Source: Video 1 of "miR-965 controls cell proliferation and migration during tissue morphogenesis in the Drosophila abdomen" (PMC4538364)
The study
The authors study the microRNA miR-965 in Drosophila histoblasts, the small diploid cells in the abdomen that are set aside in the embryo and later form the adult abdominal epidermis in place of the large polyploid larval epidermal cells. They film living pupae of control, mutant and rescued genotypes.

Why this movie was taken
It is the control, without the miR-965 mutation, for the early pupal period. esg-GAL4 drives UAS-nuclear GFP (green) in the histoblasts; larval epidermal cells are not separately labelled. The pupa was collected at 0 hr APF (after puparium formation, white pre-pupal stage) and imaged live by confocal microscopy. Single panel, labelled in the opening frame: ADHN, anterior dorsal histoblast nest (upper); PDHN, posterior dorsal histoblast nest (lower); A, anterior (top); P, posterior (bottom). Scale bar 50 µm. The printed clock runs from 00:00:00 to 09:00:00, read as hours:minutes:seconds; 55 frames, so about 10 min apart.

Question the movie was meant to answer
How do the histoblasts in the two dorsal nests behave in a control animal during the first hours of pupal development?

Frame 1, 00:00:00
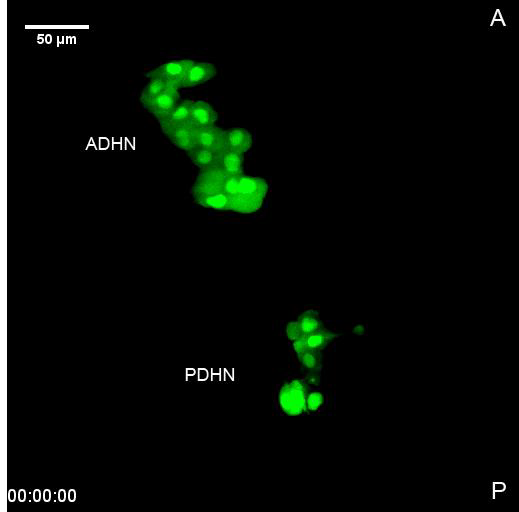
The abdominal histoblasts are waiting at the threshold of their pupal programme, as small nests of large, mostly undivided cells. Each nest sits within an epithelium of polyploid larval epidermal cells, which carry no label and so occupy the dark space around and between the nests. From other work, histoblasts grow without dividing through larval life, arrested in G2. At puparium formation an ecdysone pulse induces the Cdc25 phosphatase String, releasing Cdk1 for fast, nearly synchronous divisions with little growth between them. Only later do the nests spread and displace the larval cells. This control shows the timing and pattern of that early phase with miR-965 intact.

The anterior nest forms an irregular band with about 14 distinguishable nuclei, and the posterior nest has only a handful. Most cells concentrate nuclear GFP in a compact nucleus above a dimmer cytoplasm, so their nuclear envelopes are intact and they are in interphase, consistent with G2 arrest, although GFP cannot report DNA content. At the posterior end of the anterior nest, GFP fills a broad area with no obvious nucleus, possibly a cell already in mitosis. A very bright, rounded body in the posterior nest could be a dividing cell or simply a strong expresser; later frames should tell.

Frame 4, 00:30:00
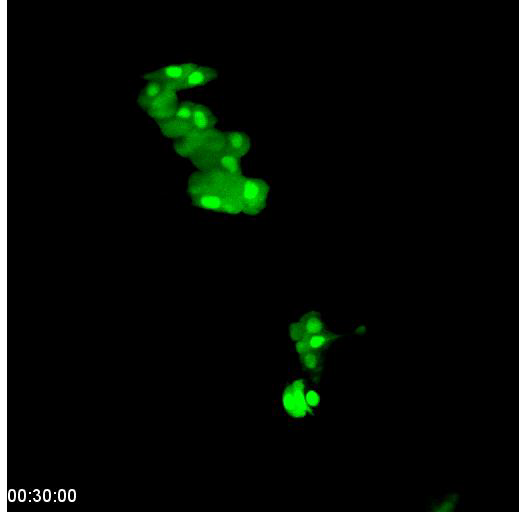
Histoblasts of the anterior nest are entering mitosis one after another, so the G2 arrest is lifting in this control within the first half hour of filming. Five of the roughly 14 nuclei lose their GFP contrast: two neighbours in mid-nest within ten minutes, then three more by 30 minutes. Those cells remain in place but fill evenly with GFP, as expected when the nuclear envelope becomes permeable and the nuclear reporter mixes with cytoplasm. Nuclei merely leaving focus would explain this even spread less well. Clefts appearing between these cells suggest mitotic rounding.

Entry is staggered, probably because each cell reaches its Cdk1 activation threshold at a slightly different time after String induction. The bright diffuse area at the posterior margin was probably dividing when filming began: a notch separates it into two lobes by 00:10–00:20, and a faint nucleus is re-forming in one of them by 00:30. The larger diffuse area beside it stays diffuse. Other work places the first histoblast divisions at 1–2 h after puparium formation (PMC2672598), so the clock probably starts somewhat after that event.

The posterior nest's recognisable nuclei stay intact, so it appears to lag. Its very bright body keeps its shape, but it is too bright to show whether its GFP is nuclear.

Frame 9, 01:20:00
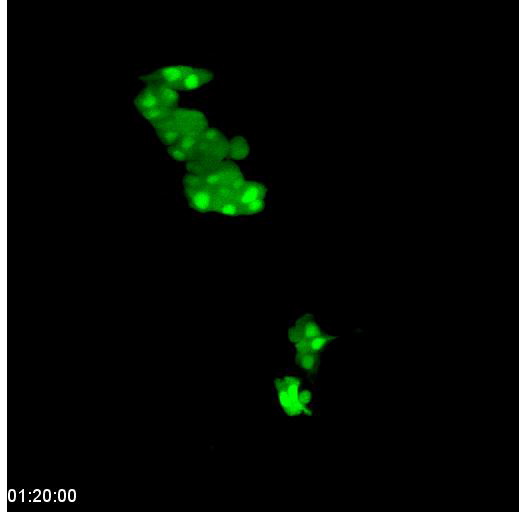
The anterior-nest histoblasts are completing their first pupal divisions while neighbours are still entering mitosis. In mid-nest, where GFP had spread evenly by 00:30, several small nuclei are clear by 01:00. At the posterior margin, the two lobes that were already diffuse at the start each show a nucleus, one by 00:40 and the other by 01:00, and others appear near the anterior end by 01:20. GFP can concentrate again only after nuclear envelopes re-form and import resumes, so these are most likely daughter nuclei, although individual pairs are hard to assign. They support the mitotic reading, with an envelope-open phase of very roughly 30–50 minutes.

A second group follows: two nuclei toward the posterior lose contrast by 00:50, and two mid-nest nuclei by 01:20. One cell at the nest margin rounds and bulges outward, consistent with mitosis or a newly separated daughter. The two most anterior nuclei have not divided.

Nuclear number rises without obvious nest expansion, as expected of divisions with little growth. The posterior nest's three clear nuclei remain intact, so it still lags. Its brightest body has dimmed enough by 01:10–01:20 to reveal two compact nuclei, so it is a cluster of at least two interphase cells rather than one dividing cell; a small round body beside it also dims.

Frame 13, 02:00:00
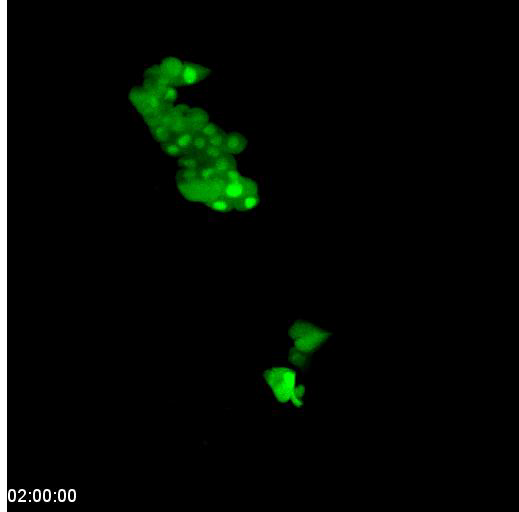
The posterior nest is now leaving its G2 arrest as well, over an hour behind the first anterior cells. Its three clear nuclei lose GFP contrast: the anterior two fade by 01:40 and are evenly filled by 01:50, and the third follows by 02:00. The first two cells keep crisp outlines, favouring nuclear envelope permeabilisation over focus loss; the third also dims overall, so focus may contribute there. In the neighbouring bright cluster, one of two intense bodies spreads evenly, probably another mitotic entry.

In the anterior nest, mid-nest cells have rebuilt many small nuclei, and the rounded marginal cell regains a nucleus, confirming its return to interphase. Late entrants continue: one of the two most anterior cells loses contrast by 01:40 and rounds up by 02:00, while a large posterior nucleus also disperses by 01:40. Its three bright neighbours remain intact. The nest's footprint barely changes, so the cells are still partitioning existing volume rather than displacing larval epidermis.

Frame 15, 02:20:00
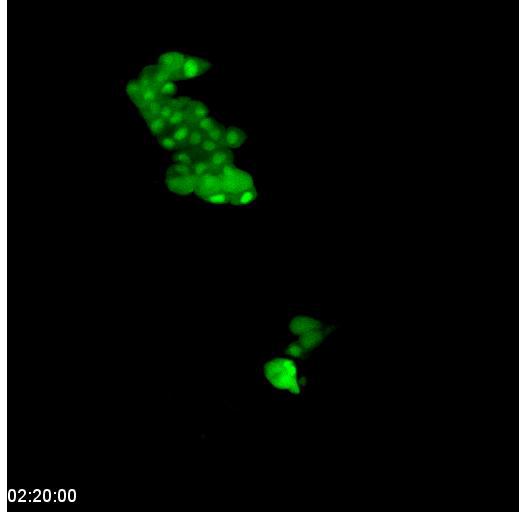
The first division wave is finishing in the anterior half of the anterior nest, while its posterior end is still entering or passing through mitosis. Cells toward the anterior that were evenly filled at 02:00 now show several small, distinct nuclei, so their envelopes have probably re-formed and nuclear import has resumed. At the posterior end, the largest of the three bright nuclei blurs by 02:10 and is dispersed by 02:20, whereas its two neighbours and the nucleus at the anterior tip remain intact. A cleft divides the broad diffuse area beside it by 02:10, which could be cytokinesis or two adjacent mitotic cells rounding apart.

In the posterior nest, the two evenly filled cells become smoother ovals, one with a thin trailing process, consistent with mitotic rounding. The third cell regains one compact nucleus by 02:20; with no sister visible, its earlier loss of contrast may have been partly focus rather than mitosis. The bright cluster rounds, and its remaining intense body becomes less distinct, possibly another entry.

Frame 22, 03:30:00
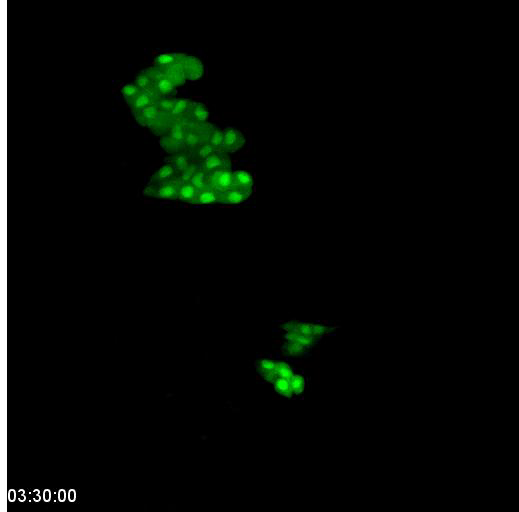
The anterior nest is finishing its first divisions as its earliest-dividing region apparently starts a second round. Posterior-end cells regain compact nuclei between 02:40 and 03:10, and those at one edge flatten into a tapered margin, as expected after mitotic rounding. At the anterior tip, the cell that rounded up at 02:00 has a compact nucleus again by 02:40, while its neighbour, the last undivided tip cell, disperses its nucleus by 03:00 and becomes lobed by 03:30, possibly dividing. Two bright nuclei at the posterior margin stay intact; they are probably the daughters rebuilt there around 00:40–01:00, now in the interphase of their second cycle.

In mid-nest, where the first mitoses occurred, several small nuclei lose contrast by 03:20–03:30. This is probably re-entry roughly three hours after the first entry, although focus loss remains possible until daughters appear. Such a short cycle would fit known histoblast behaviour, with rapid S phases and little G1 (PMC2672598).

In the posterior nest, the bright cluster notches by 02:30 and resolves into about four nucleated cells, confirming that mitosis occurred there. The two evenly filled cells give way to several small, dim nuclei, probably their daughters. The anterior nest covers roughly a fifth more area than at the start, gained mostly as posterior-end cells flatten, while the posterior nest has not spread.

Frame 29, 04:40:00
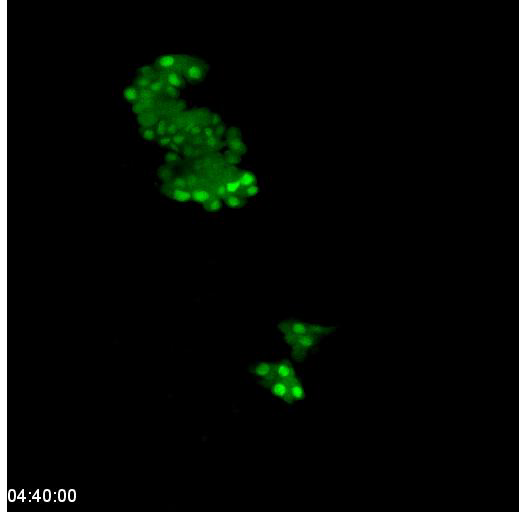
The anterior nest is going through its second round of divisions, which confirms the re-entry suspected at 03:30. Mid-nest cells stay evenly filled through about 04:00, then resolve into many nuclei, clearly smaller than before, between 04:20 and 04:40. Smaller nuclei without clear spreading fit fast divisions with little growth.

This round is also staggered. As anterior and mid-nest cells rebuild nuclei, those further posterior lose nuclear contrast, leaving a broad diffuse zone by 04:20. Posterior-margin cells disperse at 03:40–03:50, bulge outward by 04:00 and regain nuclei by 04:30–04:40. The tapered edge opposite begins to retract by 04:40, probably as neighbouring mitotic cells loosen their flat contacts. The lobed anterior-tip cell resolves into two nuclei by 04:00, apparently one per lobe, so it has probably completed its late first division; the nucleus just behind it loses contrast at the same time.

The posterior nest appears to be in interphase: its four bright cells keep intact nuclei and flatten together, while two nuclei become clearer in the dim group. Its later first division probably explains the continuing lag.

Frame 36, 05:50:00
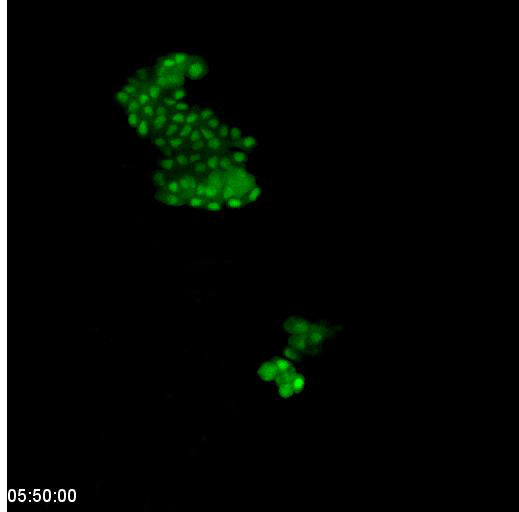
The anterior nest is completing its second round of divisions, and the posterior nest has now begun its own. Mid-nest histoblasts form an evenly spaced field of small interphase nuclei by 05:20, and those toward the anterior, evenly filled at 04:50, follow by 05:40. The nest now has roughly 60 distinguishable nuclei against about 14 at the start, close to the fourfold rise expected from two rounds. Its area has grown by only about a third over the same time, so division is still strongly reductive.

The ends finish last. One anterior-tip nucleus disperses by 05:00, and two smaller nuclei occupy that place by 05:50, probably daughters; its neighbour remains intact. Along the posterior margin, two cells disperse by 05:00, round up and regain nuclei by 05:50, while bright cells beside them enter mitosis at 05:30–05:40.

In the posterior nest, the dim group goes first: one cell fills evenly and rounds up by 05:00–05:10, and two nuclei stand in its place by 05:40. Some of the four bright cells follow, losing nuclear contrast from 05:30 and rounding up, about three and a half hours after their first entry. The nest thus keeps a similar tempo but a later start.

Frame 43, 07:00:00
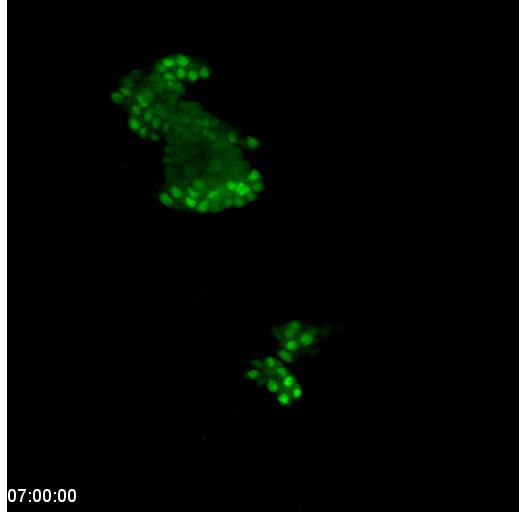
The anterior nest is apparently entering a third division round while its ends, and the posterior nest, finish their second. From about 06:10–06:20, small nuclei in the anterior half and mid-nest lose contrast. By 06:50 this diffuse zone has spread to the posterior rim, leaving clear nuclei mainly at the ends and along the flanks. Mid-nest last entered mitosis near 03:20–03:30, so the cycle is still about three hours. Because the zone also dims, tilting out of focus may contribute; reappearing smaller nuclei would settle it.

At the anterior tip, evenly filled cells have become several small nuclei by 06:40. The diffuse posterior area rebuilds nuclei by 06:20, while neighbours at the margin disperse, round up and regain nuclei by 07:00.

In the posterior nest, the bright cells divide in succession rather than together: the first two have split by 06:00, just as the other two disperse and round up, and these split by about 06:20. About eight nucleated cells are present by 06:40 and flatten together. A large dim cell rounds up and follows, becoming small nuclei. Neither nest spreads appreciably in this interval.

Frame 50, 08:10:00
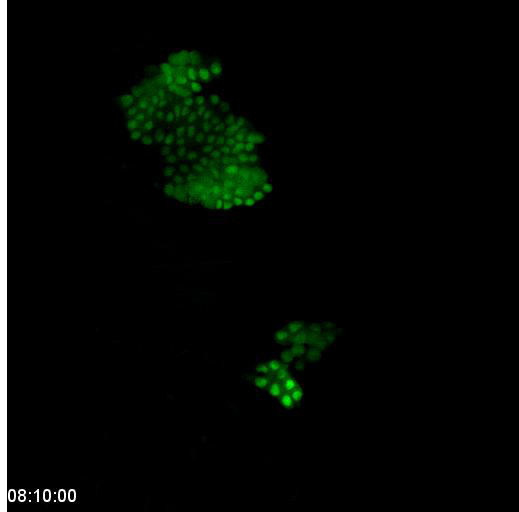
The anterior nest is completing its third division round through mid-nest, confirming that the dimming at 07:00 was mainly mitosis rather than focus loss. Nuclear GFP concentrates again in the anterior part of the diffuse zone from about 07:20 and farther posterior by 07:40, leaving a dense field of small nuclei. About 100 are now distinguishable in the nest.

The ends follow later. Cells along one anterior flank lose contrast by 07:20–07:40 and rebuild nuclei by 08:10, just as the tip cells become diffuse. At the posterior end, a broad group disperses from 07:40, while rim nuclei stay intact. A protruding flank cell rounds by 07:40 and is replaced by smaller nuclei, probably daughters.

In the posterior nest, dim cells swell and fill evenly by 08:00, then appear as more numerous small, rounded bodies, probably daughters. Their bright neighbours remain in interphase, so mitotic timing is local even within one nest. The anterior nest's waist fills slightly, but its outer extent barely grows in this interval.

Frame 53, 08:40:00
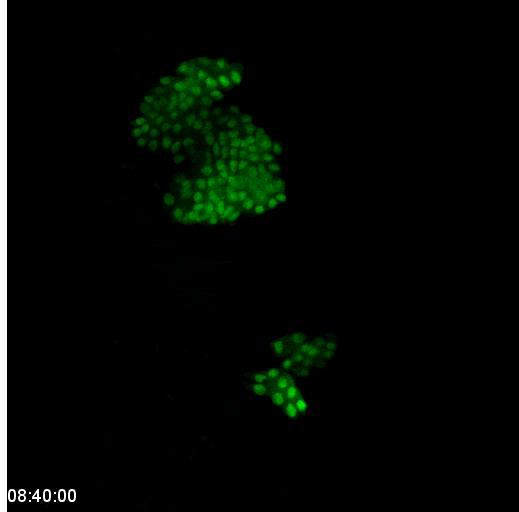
The anterior nest is finishing its third division round at both ends, where cells in mitosis at 08:10 are rebuilding nuclei. In the diffuse posterior group, small, tightly packed nuclei emerge along one side and the rim by 08:20–08:30. The opposite flank remains blurred longest and is only partly resolved by 08:40. Anterior-tip cells, evenly filled at 08:10, regain distinct nuclei by 08:30–08:40, followed by the neighbouring flank.

Along one side of the waist, nuclei fade without cytoplasmic GFP rising. That argues against another mitotic entry and fits cells tilting out of focus. The anterior part of the nest also shifts relative to its posterior part, so the underlying epithelium is probably bending or being pulled; neither change demonstrates cell loss or active spreading.

In the posterior nest, the dim rounded cells now show compact small nuclei, supporting their reading as daughters returning to interphase. Their bright neighbours still have intact nuclei.

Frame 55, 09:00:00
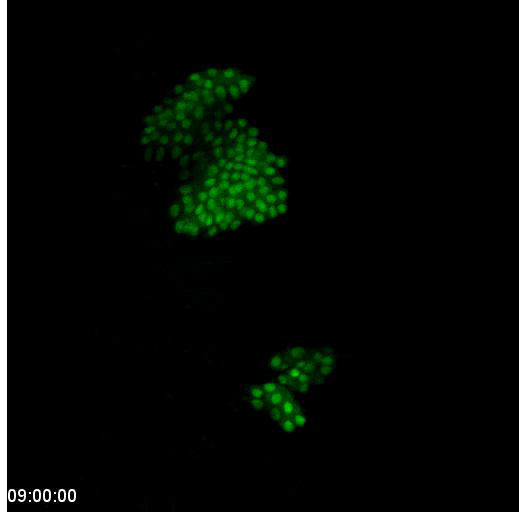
The anterior nest has finished its third division round, and nearly all its histoblasts are in interphase when the movie ends. The posterior flank that was still blurred at 08:40 resolves into small, packed nuclei by 08:50 and stays resolved at 09:00, so import has resumed in the last daughters. Three staggered rounds have taken about 14 nuclei to roughly 100–110, close to the eightfold rise expected, while projected area has grown only about one and a half times. Divisions have therefore been largely reductive, and the modest widening could reflect flattening rather than growth. A fourth round need not follow at the same tempo: other work finds that anterior-nest cell number plateaus from about 10 to 14 h after puparium formation, after three cleavage divisions and before expansion (PMC8967408).

In the posterior nest, one nucleus in the bright group fades by 09:00 to about half its brightness, but its cytoplasm does not fill. That fits loss of focus better than mitotic entry, and a nearby dim-group nucleus brightens at the same time. Both nests shift posteriorly together by about 10 µm in 20 minutes, pointing to movement of the animal or whole epidermis rather than histoblast migration.

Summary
Abdominal histoblasts are diploid cells held, from other work, in G2 through larval life and released by ecdysone-induced String (PMC2672598). Here they turn a few large cells into many small ones before replacing larval epidermis. Mitosis shows as nuclear GFP spreading through the cell, then concentrating again in smaller daughter nuclei. At least one posterior-end cell of the anterior nest was probably already dividing when filming began. Mid-nest cells entered first mitoses from 00:10, second near 03:20 and third from about 06:10–07:00, roughly three hours per cycle, with the anterior tip following later. About 14 nuclei became roughly 60 by 05:50 and about 100–110 by 09:00. The posterior nest's three clear nuclei changed only at 01:40–02:00; its dim group began dividing again at 05:00 and its bright group at 05:30–06:40, reaching just over 20 nuclei in the whole nest by the end. The anterior nest widened gradually and its waist filled, reaching about one and a half times its starting area, far less than the rise in cell number. Division is therefore largely reductive, matching the three cleavage divisions at constant tissue volume described in other work (PMC8967408).

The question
In this control, histoblasts of both dorsal nests divide repeatedly within coherent patches, with modest widening and no obvious cell dispersal. The movie answers clearly for the anterior nest: 00:00, 04:40 and 09:00 show rising number and falling nuclear size, while 02:00 and 07:00 catch cells with dispersed GFP. It answers partly for the posterior nest, where few cells, unequal brightness and focus changes obscure individual divisions, though 02:00, 04:40, 07:00 and 09:00 show the increase. It cannot show larval-cell replacement, since those cells are unlabelled and spreading had not clearly begun, nor what miR-965 does, which needs the mutant and rescue movies.

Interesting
1. Division order is patterned but not a simple wave. Posterior-end and mid-nest cells lead the first round; mid-nest leads the second and the anterior half with mid-nest the third, while the anterior tip lags in all three. Position may set String induction or ecdysone response. The tip's lag is fairly certain, its cause unknown. Imaging a string transcription reporter with a FUCCI cell-cycle sensor, then altering ecdysone receptor in single-cell clones, would test this.

2. The bright and dim groups of the posterior nest divide at different times, and late-dividing anterior cells are often bright too. Nests are sometimes split at 0 h after puparium formation in other animals as well (PMC8967408), so the two groups may be a normal variant. Lineage-related cells may share timing, or fewer divisions may dilute GFP less. Confidence is moderate, because depth also affects brightness. Lineage tracing with a second constitutive marker would separate these.

3. A posterior-nest cell bears a tapered process at 00:00, 02:00 and 04:40, and a faint one remains at 07:00. It could contact larval cells or foreshadow migration, or be a thinly stretched cell edge. Confidence is low. Membrane-GFP in histoblasts, with larval junctions labelled, would show what it touches and whether it moves.

